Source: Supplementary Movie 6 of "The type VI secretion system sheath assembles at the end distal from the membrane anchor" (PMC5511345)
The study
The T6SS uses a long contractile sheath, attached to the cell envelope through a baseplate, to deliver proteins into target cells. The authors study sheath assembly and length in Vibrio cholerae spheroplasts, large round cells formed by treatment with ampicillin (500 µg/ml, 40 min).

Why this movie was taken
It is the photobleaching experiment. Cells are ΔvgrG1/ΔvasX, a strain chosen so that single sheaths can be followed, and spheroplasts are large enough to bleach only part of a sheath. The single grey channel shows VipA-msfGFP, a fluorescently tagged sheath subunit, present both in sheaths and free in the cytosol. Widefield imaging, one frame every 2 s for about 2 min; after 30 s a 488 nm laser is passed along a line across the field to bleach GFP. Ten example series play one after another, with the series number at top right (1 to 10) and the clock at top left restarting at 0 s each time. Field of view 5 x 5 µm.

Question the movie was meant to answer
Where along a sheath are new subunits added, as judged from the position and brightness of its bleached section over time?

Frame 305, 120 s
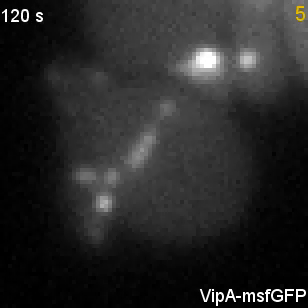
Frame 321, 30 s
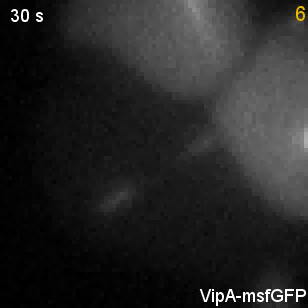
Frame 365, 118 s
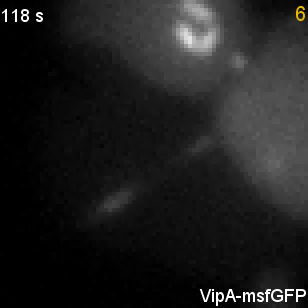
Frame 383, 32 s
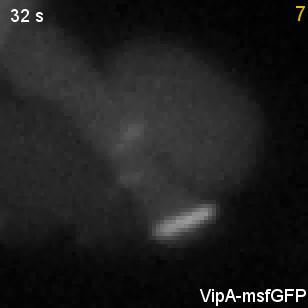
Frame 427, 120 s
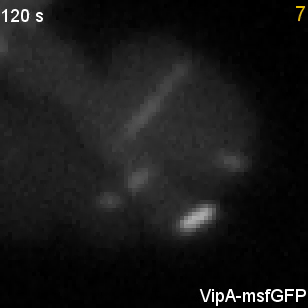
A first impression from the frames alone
A probably contracted sheath bends into a hook or ring about 0.6 µm wide. Seen: a straight, intense VipA rod pulls off the envelope at 106-110 s, thickens, kinks by 114 s and is a hooked, ring-like body at 118 s. Known: contracted VipA/VipB is a dense, rather stiff tube, and contracted sheaths usually look like short straight rods. A strong bend within a few seconds is unexpected. Inference: a long sheath recoiling in a confined space may buckle, or may break into two or three linked pieces. ClpV pulling subunits from one side could also curve it. Sheath breakage might be an early step in recycling that is hard to see in narrow rod-shaped cells.

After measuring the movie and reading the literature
One secretion sheath kinks and forms a hook
In one round cholera bacterium, a long and probably already fired secretion sheath goes from straight to kinked to a hook about 0.5 µm across within eight seconds, and one similar sheath in another movie of the paper suggests, without proving it, that the cell's recycling enzyme is taking it apart.

The tests that would settle this could not be run: there is no ClpV label in this movie, no ΔclpV comparison, and no resolution to tell a bent tube from fragments lying end to end. What follows is one sheath, in 1 of 10 series.

The T6SS sheath assembles extended, fires by shortening to about half, and is recycled by the unfoldase ClpV. The first reader saw a sheath in the upper neighbour of series 6 bend into a hook. That is real. A faint, defocused rod brightens about threefold between 74 and 82 s and swings round. At 102-110 s it is straight within 24-57 nm; at 114 s it is kinked, and at 118 s it is an open hook about 0.49 µm across with two gaps. 'Ring' overstates it. Saturation and drift do not account for it. Contraction is likely but unproved: the upper end is outside the frame, and brightness swings twofold with focus, rising again at 98 s.

Recoil is unlikely, because firing takes under 2 ms and the rod is straight after its brightening steps. Recycling fits better. In 1 Movie 2 sheath, length drops from 2.64 to 1.67 µm, ClpV accumulates for 40 s, and by eye the sheath sags and becomes separate pieces 40-50 s after contraction. The straightness number does not support the sag (38 nm at that frame), since neighbours merge with it. A second Movie 2 cell has kinked, ClpV-bearing sheath, but crossing sheaths are not excluded. That is 2 of 8 examples followed, in another strain and at 60 min. Figure 1b shows one more sheath growing uneven under ClpV.

Against a general rule, the shortened rods of series 7 and 10 stay straight to within 23 nm for 32 and 24 s, and signal in series 6 does not fall steadily. The contraction-to-kink delay may be 16 to 40 s, so the timing match is weak.

The paper describes ClpV disassembly but, in the text read, not bending; Figure 5 and Supplementary Figure 6 do not show this neighbour. The nearest paper opened, PMC6745524, reports bent and detached sheaths in V. cholerae tagA mutants during growth. What remains new is a single filmed kink-to-hook in a probably contracted sheath, best read as disassembly of a long sheath seen unusually well. Whether such sheaths generally soften or break along their length is untested. Fast two-colour imaging with and without ClpV would decide.

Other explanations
1. Two or more sheaths, or fully separated fragments, overlapping in projection: about 30%. For: unequal brightness either side of the kink, two rim gaps, two components at half threshold. Against: one straight rod is seen 4 s before the kink, so separate sheaths would have to have been aligned; the lower U looks continuous, near the resolution limit.
2. Recoil buckling at contraction: about 5%. Contraction takes under 2 ms; the rod is still straight at 102-110 s, after all its brightening steps. A contraction between 110 and 114 s is not excluded by length.
3. An extended sheath bent by continued growth, as in tagA mutants: about 5%. Against: bright and compact here; no tagA deletion is listed for the strain. Contraction was not proved, so it cannot be excluded.
4. A straight rod tumbling during the exposure: under 5%; blur would not give a sharp U with a dark centre.
5. Polysheath or aggregate: under 5%; shape changes in seconds.

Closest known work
PMC6745524 (opened, passages around bending): nearest. V. cholerae tagA mutants make long sheaths that bend while polymerizing and may detach; cites bending and breaking in E. coli tagA mutants; bent structures are 'not readily observed in the parental strain'. Same: bent, detached V. cholerae sheaths in live cells. Differs: a growth defect of extended sheaths in rods without tagA.
PMC5511345 (source, opened): contraction and ClpV disassembly of long sheaths in the same spheroplasts; bending not described in the text read.
PMC7545191 (opened, passages): long, curved sheaths in tagA mutants; again growth.
PMC5481754 and PMC4239648 (search listings only, not opened): ClpB or ClpV disassembles contracted sheaths.
Left as new: one filmed kink-to-hook in a probably contracted sheath without tagA deletion.

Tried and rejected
Saturation and drift. A closed ring (two gaps). Recoil as the likely cause (timing). Generality: shortened rods in series 7 and 10 stay straight, though they are shorter and followed for only 32 and 24 s, so length and time are not separated. The V in series 10 is two growing sheaths, not a bend. Contraction could not be proved by length (cropped) or by brightness (focus swings). The principal-axis measure failed on the hook (circle fit used) and on the crowded Movie 2 sheath, where it disagrees with the visual sag.

